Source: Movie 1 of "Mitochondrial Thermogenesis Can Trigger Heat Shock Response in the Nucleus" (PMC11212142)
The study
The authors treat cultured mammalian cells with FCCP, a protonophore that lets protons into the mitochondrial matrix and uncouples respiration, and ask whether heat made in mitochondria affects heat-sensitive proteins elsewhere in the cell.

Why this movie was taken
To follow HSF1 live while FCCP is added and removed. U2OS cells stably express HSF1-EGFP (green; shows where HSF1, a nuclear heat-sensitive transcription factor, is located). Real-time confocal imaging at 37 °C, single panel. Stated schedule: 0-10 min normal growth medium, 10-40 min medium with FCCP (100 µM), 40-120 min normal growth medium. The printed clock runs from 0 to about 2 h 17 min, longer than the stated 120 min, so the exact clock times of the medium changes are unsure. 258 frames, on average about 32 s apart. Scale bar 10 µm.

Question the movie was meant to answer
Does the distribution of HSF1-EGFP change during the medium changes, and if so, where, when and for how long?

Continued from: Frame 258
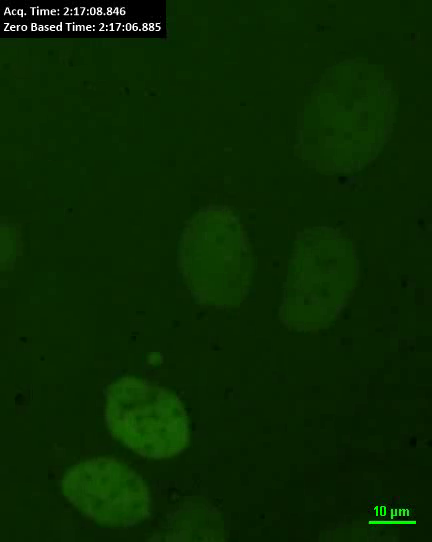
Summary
HSF1 is a nuclear transcription factor that, in other work, chaperones restrain until heat or misfolded protein frees it to trimerize and bind DNA. In these U2OS cells it made one reversible rearrangement within the nucleus. HSF1-EGFP was diffuse in normal medium and still diffuse at 13:46, some minutes after FCCP probably arrived during an imaging pause at 8:31 to 9:46. First foci appeared in the two brightest nuclei at about 14 to 15 minutes, and dimmer nuclei followed at about 18 to 23 minutes. Foci grew in place while the nucleoplasm dimmed, which suggests recruitment of existing HSF1 to fixed sites, probably satellite III repeats forming nuclear stress bodies. Most nuclei also contracted, by roughly 12 to 16% in cross-section where this could be measured well. After the probable washout, during a second pause from 36:46 to 39:08, foci faded from about 41 minutes, small ones first, while the nucleoplasm brightened and the nuclei widened again. The last focus, at one nuclear edge, was gone by about 61 minutes. HSF1 then stayed diffuse until 2:17:08, with no second wave and no obvious sign of dying cells.

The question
Yes: HSF1-EGFP redistributes from diffuse nucleoplasm into nuclear foci and back, with no visible exchange with the cytoplasm. Foci were present from about 14 to 61 minutes in this field. The movie answers this clearly: compare 0:00 (diffuse), 39:08 (foci in every clearly imaged nucleus), 1:12:38 and 2:17:08 (diffuse). The clearing time is local: in the paper's wide view of the same experiment, the number of foci peaks near 41 minutes and most nuclei clear by about 70, but a few on the far side keep foci past 85 minutes. The slow nuclei lie together, so uneven washout may contribute. The medium changes are inferred from pauses, shifts and background, so delays carry an uncertainty of one to two minutes. There is no vehicle control, although the probable washout, also a medium change, was followed only by recovery here. The cause is not answered: heat, ATP loss and acidification all remain possible. ATP loss deserves attention, because HSP70-family chaperones need ATP to strip HSF1 from DNA in vitro (PMC7360973), and in yeast acidification promotes Hsf1 activation during heat shock, though acid alone is not enough to trigger the response (PMC7449696).

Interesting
First, nuclei contracted under FCCP and re-expanded after washout, in step with HSF1. I am fairly confident, because the wide view shows a median loss of about 12% that recovers, though faint nuclear edges limit precision. ATP depletion compacts chromatin reversibly in HeLa cells (PMC3694102), so this may report energy loss. A DNA or lamin marker with an ATP sensor would test it.

Second, the micronucleus never formed visible foci while its neighbouring nucleus did. It may lack the right DNA, or its HSF1 may be cut off or inactive. I am confident of the absence in this optical section, but it is one micronucleus. Satellite III FISH and envelope markers across many micronuclei would test this.

Third, foci within one nucleus emptied at different rates, and the edge focus outlasted the inner ones by several minutes. Starting size or local DNA could set retention. The difference is clear, its cause is a guess. Z-stacks, FRAP and satellite III labelling, with and without HSP70 inhibition, would help.

Fourth, the two brightest nuclei formed foci first, suggesting that HSF1 concentration helps set the threshold. The trend is not strict, because the dimmest nucleus responded before a brighter one, and few cells are visible. Titrated expression and endogenously tagged HSF1 would test this, and would show whether overexpression exaggerates the response.

